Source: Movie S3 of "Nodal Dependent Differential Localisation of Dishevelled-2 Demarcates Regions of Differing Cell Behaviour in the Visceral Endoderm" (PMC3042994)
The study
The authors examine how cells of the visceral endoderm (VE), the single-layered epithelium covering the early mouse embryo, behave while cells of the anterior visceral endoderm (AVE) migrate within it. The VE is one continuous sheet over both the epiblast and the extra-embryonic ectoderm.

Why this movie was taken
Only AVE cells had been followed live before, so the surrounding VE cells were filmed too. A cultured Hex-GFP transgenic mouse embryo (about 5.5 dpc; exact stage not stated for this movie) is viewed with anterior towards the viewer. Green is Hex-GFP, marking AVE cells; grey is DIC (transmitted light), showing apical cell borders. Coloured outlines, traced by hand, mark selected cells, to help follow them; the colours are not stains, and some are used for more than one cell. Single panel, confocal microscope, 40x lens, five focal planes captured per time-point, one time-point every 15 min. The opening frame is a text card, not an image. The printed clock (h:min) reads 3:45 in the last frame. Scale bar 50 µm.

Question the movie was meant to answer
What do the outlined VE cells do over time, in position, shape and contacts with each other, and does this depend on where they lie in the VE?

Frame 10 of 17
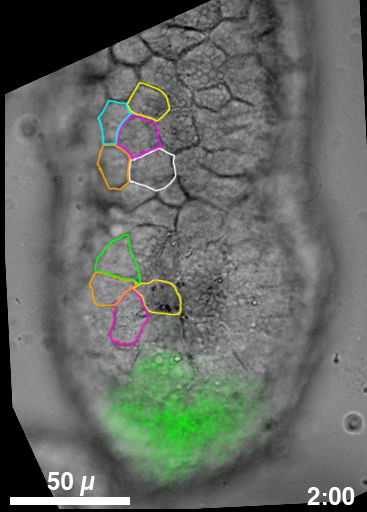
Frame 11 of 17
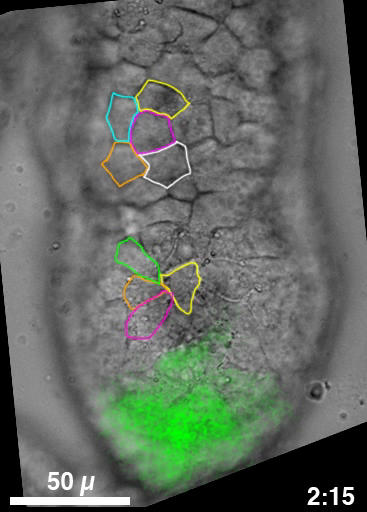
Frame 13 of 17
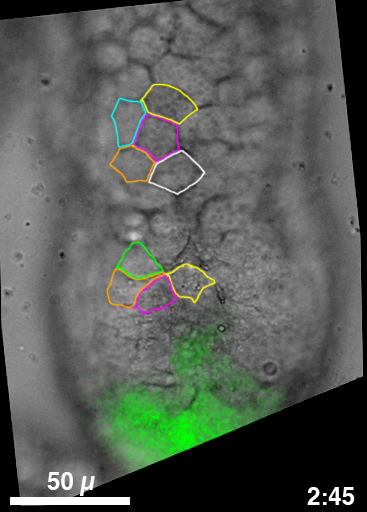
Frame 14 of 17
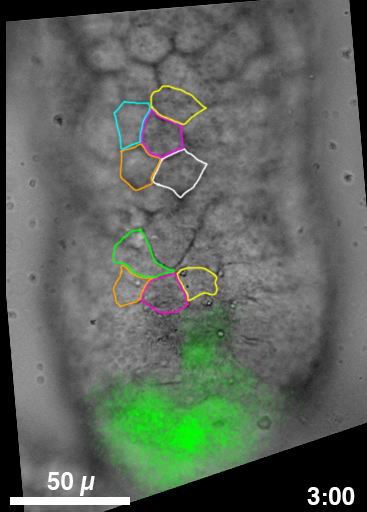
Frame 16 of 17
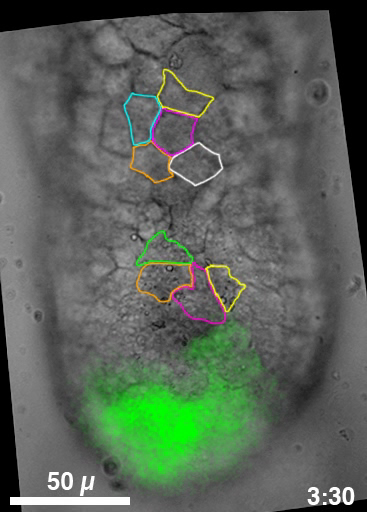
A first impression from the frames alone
Distal cell twice thins to a sliver, then expands within 15 min. Seen: the traced apical outline of the distal cell is a thin sliver at 1:45 and a broad, long cell at 2:00. It is thin again at 3:15 and broad again at 3:30. At 3:15 the second lateral cell is also small, and it too is larger at 3:30. Inference: embryonic VE cells may go through slow cycles of apical constriction and re-expansion, perhaps partly coordinated between neighbours. Such cycles would loosen the sheet and explain why contacts keep reversing. Known: pulsed actomyosin contraction drives junction changes in other epithelia, usually on a scale of minutes, so pulses over tens of minutes would be unusual. With two events and 15-min sampling, periodicity cannot be claimed, and faster pulses could be aliased.

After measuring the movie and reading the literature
Cell's drawn outline shrinks and regrows, unexplained
The hand-drawn outline of a cell just ahead of the migrating cells doubles in area twice within 15 minutes, but its edge cannot be seen when the outline is smallest, so the movie does not show that the cell rhythmically squeezes and relaxes.

The test that would decide this, apical area from a membrane marker or from the focal planes not shown, cannot be run here. What follows concerns drawn outlines.

The visceral endoderm over the epiblast must let AVE cells through while staying sealed, so a cell that repeatedly shrinks and re-opens its apex would matter. The outlines do what the first reader said: the distal cell goes from 617 to 1283 px at 1:45-2:00 and from 652 to 1429 px at 3:15-3:30, and the lateral cell from 574 to 1341 px in the second interval. The ratios survive other boundary definitions. But the two lows differ. The first ends a long decline; the second is one frame in which three of four embryonic outlines are much smaller while the abembryonic cells hold steady.

Such doublings occur in 2 of 4 traced embryonic cells here and 2 of 4 in Movie S5, and in 0 of 7 abembryonic cells. Either embryonic cells really change more, as the authors say, or their fainter borders are traced less well. For the distal cell the second is plausible: no dark border is detectable inside its outline in either sliver, though a weak one is in the broad outlines that follow. In the first event its interior also switches from darker to brighter than its surroundings and back. At 3:15 the lateral outline sits about where the distal cell had been.

Several measurements go the other way. The second event has no brightness switch, and brightness does not follow area overall. In S5 one cell grows 2.78-fold between frames in which its borders are visible. The authors used five focal planes and traced only margins they judged unambiguous. So I lean to tracing as the main inflator of these two doublings, at about even odds, with real non-periodic change close behind.

Cycling is not supported: two events in 1 of 4 cells, no excess of turning points, and a neighbour correlation that vanishes without the 3:15 dip. The cause is untested.

The paper says embryonic cells change shape continuously, plots an averaged shape factor, and its Fig 2A frames skip both slivers; Fig 7 draws the cells as labile. Migeotte et al. saw AVE cells with small hidden apices surface during filming. Pulsed constriction over tens of minutes is known in mouse epiblast.

What remains as possibly new is reversible twofold apical change in single non-AVE cells, unproven. Filming a membrane reporter in 3D every 1-2 min would settle it.

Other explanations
1. Real, non-periodic apical area change, e.g. during intercalation or as neighbours cover and uncover the apex (about 38%). For: doublings in 4 of 8 traced Epi-VE cells and 0 of 7 ExE-VE cells in two embryos; the S5 case with visible borders; AVE cells with small hidden apices seen to surface (PMC2914637). Against: the slivers here lack visible borders; that report is of AVE cells. Mechanism untested.
2. Slow, partly coordinated cycles of apical constriction (about 6%). For: two low-to-high transitions in 1 of 4 cells. Against: magenta has 6 turning points of 12 v about 8 expected at random; magenta-orange step correlation r=0.50, p=0.09 falls to 0.01 without the 3:00-3:30 steps; 0 of 6 Epi pairs below p=0.05. No myosin or volume data.
3. Wrong cell traced in some frames (about 5% as the whole account). For: brightness reversal, displaced orange outline. Against: no brightness jump in the second event; neighbour order kept.
4. Rotation, scale, focus or mitosis (about 3%). ExE-VE sum steady at 3:15; Epi sharpness at 3:15 (4.84) is between its neighbours (4.04, 5.10). Local focus not excluded. Mitosis not tested (no nuclear marker).

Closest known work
PMC3042994 (opened): this movie; continuous Epi-VE shape change v static ExE-VE. Left over: reversible twofold outline change in single cells, which it neither plots nor describes.
PMC2914637, Migeotte 2010 (passages read): nearest outside result; Hex-GFP cells with small apices hidden by spread neighbours became visible during filming. Same: changing apical exposure in this tissue. Differs: AVE cells, no repeated shrink and regrowth.
PMC3274502, Trichas 2012 (passages read): same DIC 15-min method; packing and rosettes; no area oscillation in passages searched.
PMC10171865, Francou 2023 (passages read): pulsed ratchet-like apical constriction in mouse epiblast, 5-min frames, over 25-90 min. Differs: E7.5 ingression, minimal expansion.
PMC4216468 (passages read): review restating Epi-VE lability.
PMC6553843 (passages read): Epi-VE divisions with AVE migration; cites Shioi 2017 on apical constriction in distal VE (not found in search, not read).
PMC11511681 (term search, no match).

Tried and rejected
Boundary-width artefact: ratios persist after 1-3 px dilation. Whole-image scale: ExE-VE sums steady at 3:15. Coordination: depends on one frame. Brightness as a sign of mistracing: holds for the first event only, no overall correlation. Border contrast: weak test, since 1 of 4 ExE-VE outlines also scores near zero and overlays hide the border pixels. Texture registration: Epi patch NCC only 0.15-0.30, so not used to judge cells. S4 per-cell area not obtained. First area script failed, replaced. The white ExE-VE cell and open early outlines are not measured.

